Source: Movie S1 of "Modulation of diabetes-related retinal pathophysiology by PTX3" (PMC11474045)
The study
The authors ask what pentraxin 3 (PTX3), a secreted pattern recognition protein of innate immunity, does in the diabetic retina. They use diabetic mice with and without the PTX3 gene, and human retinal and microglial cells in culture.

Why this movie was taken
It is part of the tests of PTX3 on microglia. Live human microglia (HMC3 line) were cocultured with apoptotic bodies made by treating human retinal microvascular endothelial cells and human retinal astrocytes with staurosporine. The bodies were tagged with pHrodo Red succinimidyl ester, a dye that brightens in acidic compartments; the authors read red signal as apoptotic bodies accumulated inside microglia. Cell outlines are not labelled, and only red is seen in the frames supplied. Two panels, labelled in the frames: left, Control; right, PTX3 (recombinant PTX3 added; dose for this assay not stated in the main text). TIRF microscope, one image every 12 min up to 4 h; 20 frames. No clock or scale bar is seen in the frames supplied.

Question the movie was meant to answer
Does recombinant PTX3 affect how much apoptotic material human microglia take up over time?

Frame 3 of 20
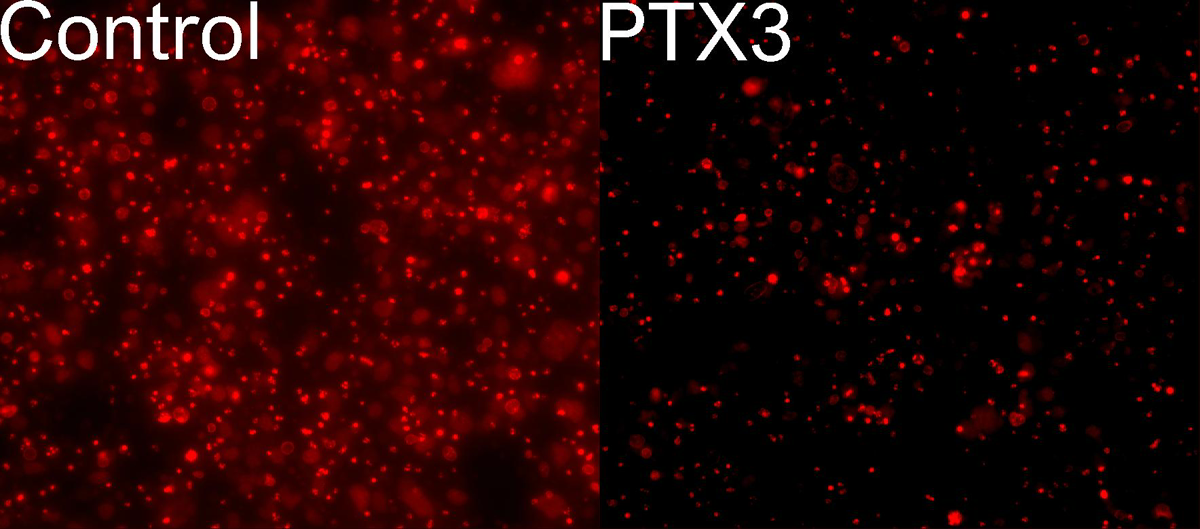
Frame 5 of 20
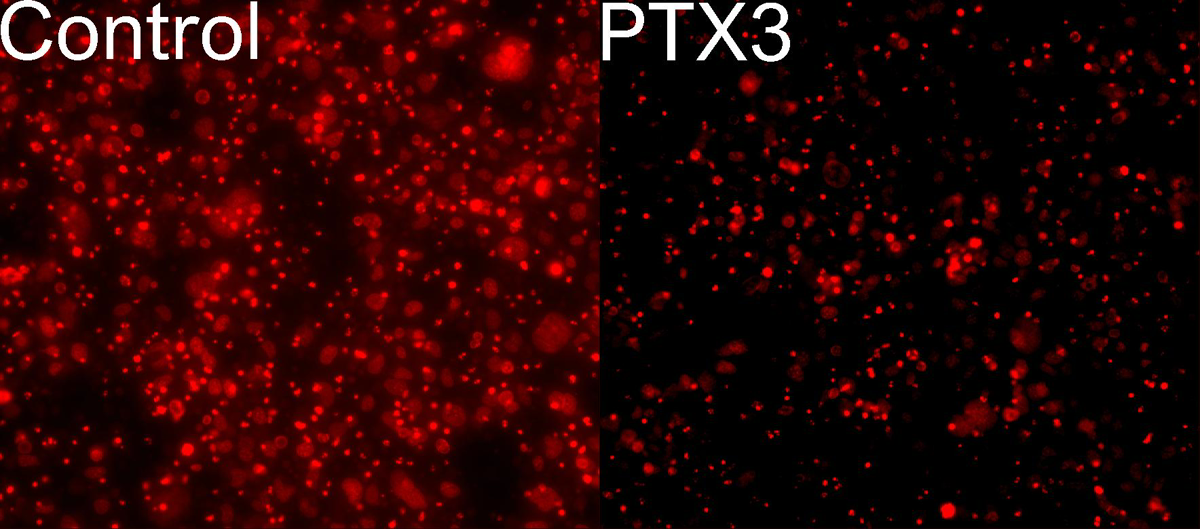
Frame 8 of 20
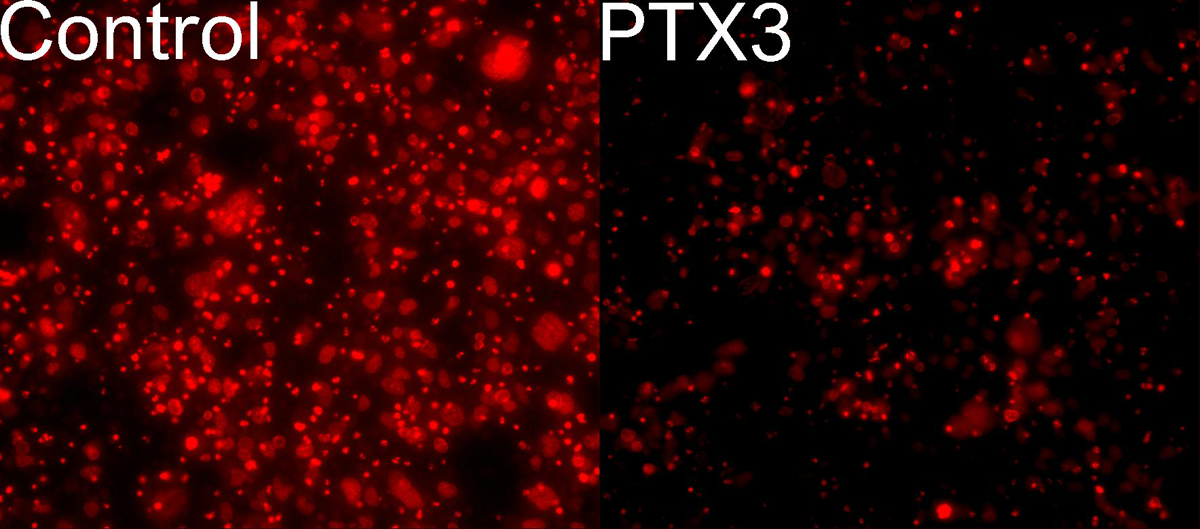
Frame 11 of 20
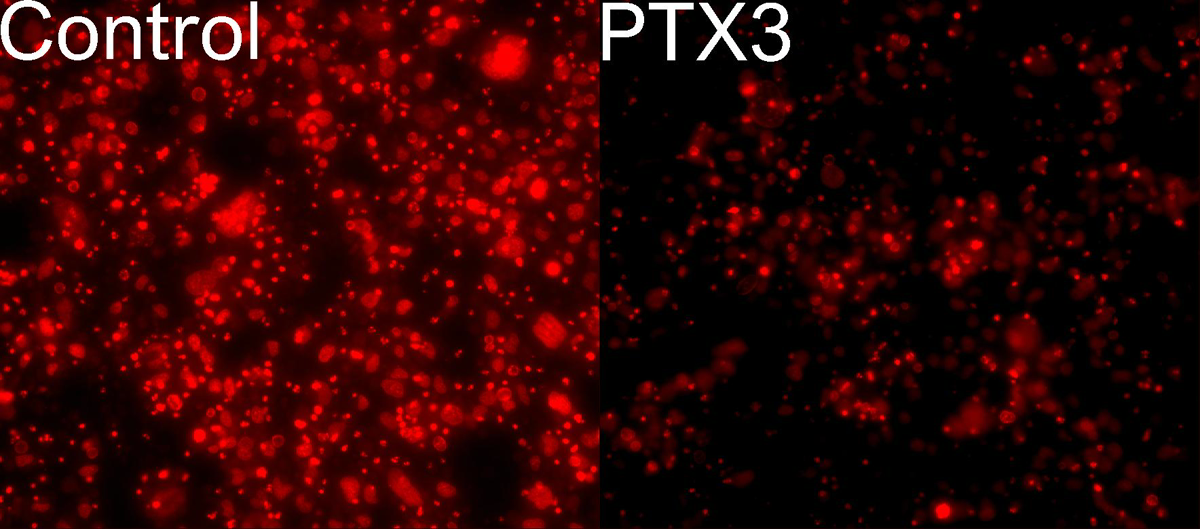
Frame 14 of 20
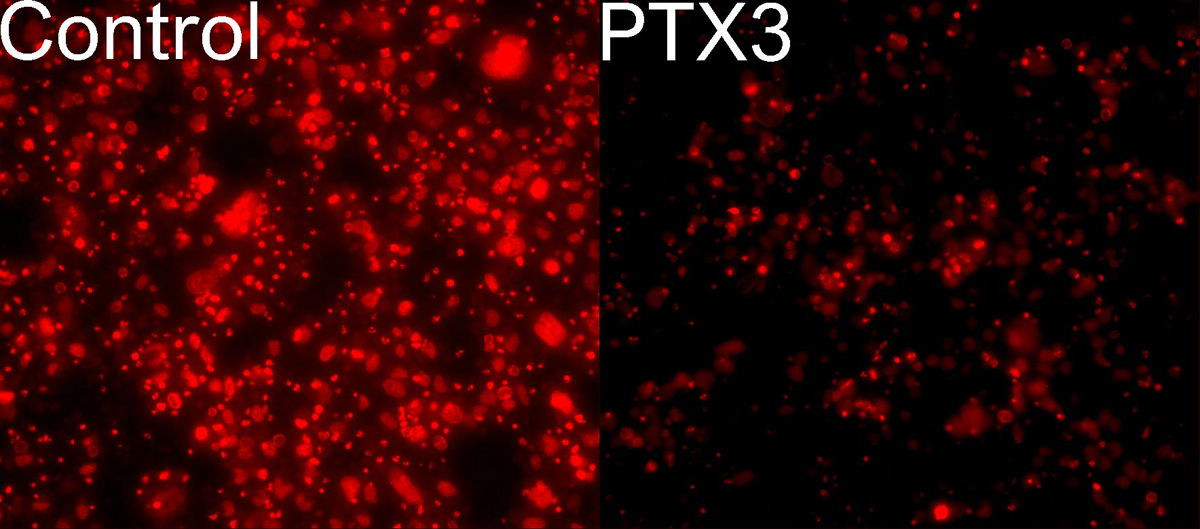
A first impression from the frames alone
Ground vacated by moving debris loses its diffuse haze too, so the haze may belong to the hidden cell layer. Seen: when puncta pack into the knot (frames 6-8), the area they leave becomes one of the darkest in control. A second dark patch opens behind bodies moving toward the central dark space (about frames 8-11). Out-of-focus material floating above should not clear exactly where attached bodies leave. Inference: part of the haze may be carried by the cells or an adherent film, for example cells stained by leftover reactive dye or holding many unresolved small phagosomes. The dark gaps would then be retraction gaps that outline the unlabelled cells. This would also undermine treating the haze as simple background when control is compared with PTX3.

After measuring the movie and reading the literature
Dark gaps open where cell debris is swept
When glowing cell debris packs into clumps in this one field, the red haze over the vacated ground goes with it, so the haze is not a uniform background, but the movie cannot tell whether it comes from blurred debris stacked at other heights or from the hidden cells themselves.

The observation holds; its cause is not settled. In the Control panel, bodies above the large lumpy mass pack into a knot at frames 7-8, and haze over the ground they leave falls 45, 25, 12 in three frames and stays low. A second gap opens behind bodies moving to the central dark space, 54 at frame 7 to 27 at frame 11. The movie has contrast or focus-like steps at 4-5 and 7-8, but against references in the same frame gap A still falls from 0.66 to 0.10 and gap B from 0.93 to 0.35. Between frames 6 and 12, 8 of 9 emptied sites lost more haze than 95% of sites that kept their bodies. By frame 20 only 5 of 9 did, so haze can return, or outlast bodies.

This supports the first half of the interpretation: haze is not a uniform glow of the medium. At gap A signal is moved, not lost, since a 55 px disc keeps its total across frames 7-8.

The second half, that cells carry the haze, cannot be decided. A map of sharp and blurred bodies predicts the change at 9 of 9 left-out sites within the stable-site range. That looks like plain blurred debris, but the test has a blind spot: a fake film tied to the bodies, as a glowing cell would be, was absorbed too. Other measurements go against the plain reading. Isolated sharp bodies have almost no halo beyond 8 px, so only bodies at other heights could supply the haze. The lower-left corner has about half the haze at equal body signal. And a fan beside the mass gains haze on one side only, beyond the model (74 against 50).

I favour stacked out-of-focus bodies swept by an unseen cell (55%), with cell-held haze a live rival (30%). The sweeping cell is inferred.

The paper plots only normalised fluorescence (Fig. S14); Figs 3 and 4 do not show this assay. Dark ground left by particle-gathering cells is known from PMC1079802; what is new is small, the haze leaving with the bodies in one field. The PTX3 panel is clipped to black, so this movie cannot compare haze between arms. Its use is as a caution: red here is read as intracellular in the legend, and part of it is spatially structured haze of unknown source.

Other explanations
1. Haze held by the cell layer (stray dye or unresolved phagosomes), gaps = retraction: about 30% as the main source at the gaps. For: in-focus halos are too short; haze per body differs between regions; the fan gains haze (central patch 24 to 52, f6 to f20) while body signal rises only 7 to 14, on one side of the mass (near-mass ring 42 to 86; opposite side 111 to 67). A film tied to cells passes the body test unseen. Against: no cell visible; two washes; gap edges are mostly soft, about 20 px, though glow overlays them. Out-of-focus bodies could fill the fan.
2. Uniform haze or dye in the medium: under 5%. The fitted uniform term is 0 and dark patches last all movie.
3. Focus or display change as cause of the gaps: about 5%. Steps are real, but loss is local, survives within-frame scaling and starts at f7, before the second step.
4. Bleaching or pH dimming: about 3%. Signal conserved within 55 px at A; not tested at B.
5. Uneven illumination or regional difference in depth: not excluded as a cause of the lower-left difference; unlikely to open gaps in 1-4 frames.
6. Passive slide or peeling of debris with no cell (about 20% for the motion). For: no cells seen. Against: in the flow maps A and B move at different times with little motion nearby (by eye).

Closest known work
Nearest: PMC1079802 (opened). Cells on fluorescent microspheres clear and ingest them, leaving dark tracks, and cell fluorescence equals that of an equal uncleared area. Same: dark ground where particles are gathered, signal kept. Differs: bound beads, fixed stained migrating cells, haze not studied. Left as new: only that haze between apoptotic bodies leaves with them in this one pHrodo field.
PMC2195451 (opened): bead-clearing tracks in 96-well plates, transmitted light, migration screen.
PMC6286334 (opened): pHrodo-annexin on apoptotic cells; background colour even at higher pH; many assays cannot separate bound from engulfed. Differs: other probe, no spatial haze.
PMC13271951 (opened): HMC3 review; debris clearance, nothing on haze in the passages read.
Openings only: PMC5600337, PMC3103530 (PTX3 and dead cells); PMC10667587 (dye esters stain cells broadly); PMC4550233 (uneven TIRF illumination).

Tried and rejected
Display or focus step as cause (within-frame scaling). Drift (registered). Bleaching at A (conservation). PTX3 panel as comparison (clipped). Edge sharpness as film v blur (not decisive). First body model, partly circular; second, with gaps left out, then shown by injected film to be blind to cell-tied haze, so my earlier lean to body light was lowered from 75% to 55%. In-focus glow as the source: rejected by isolated-body halos. Third candidate gap (450,265): 37 to 26 with few bodies at any time, not counted.

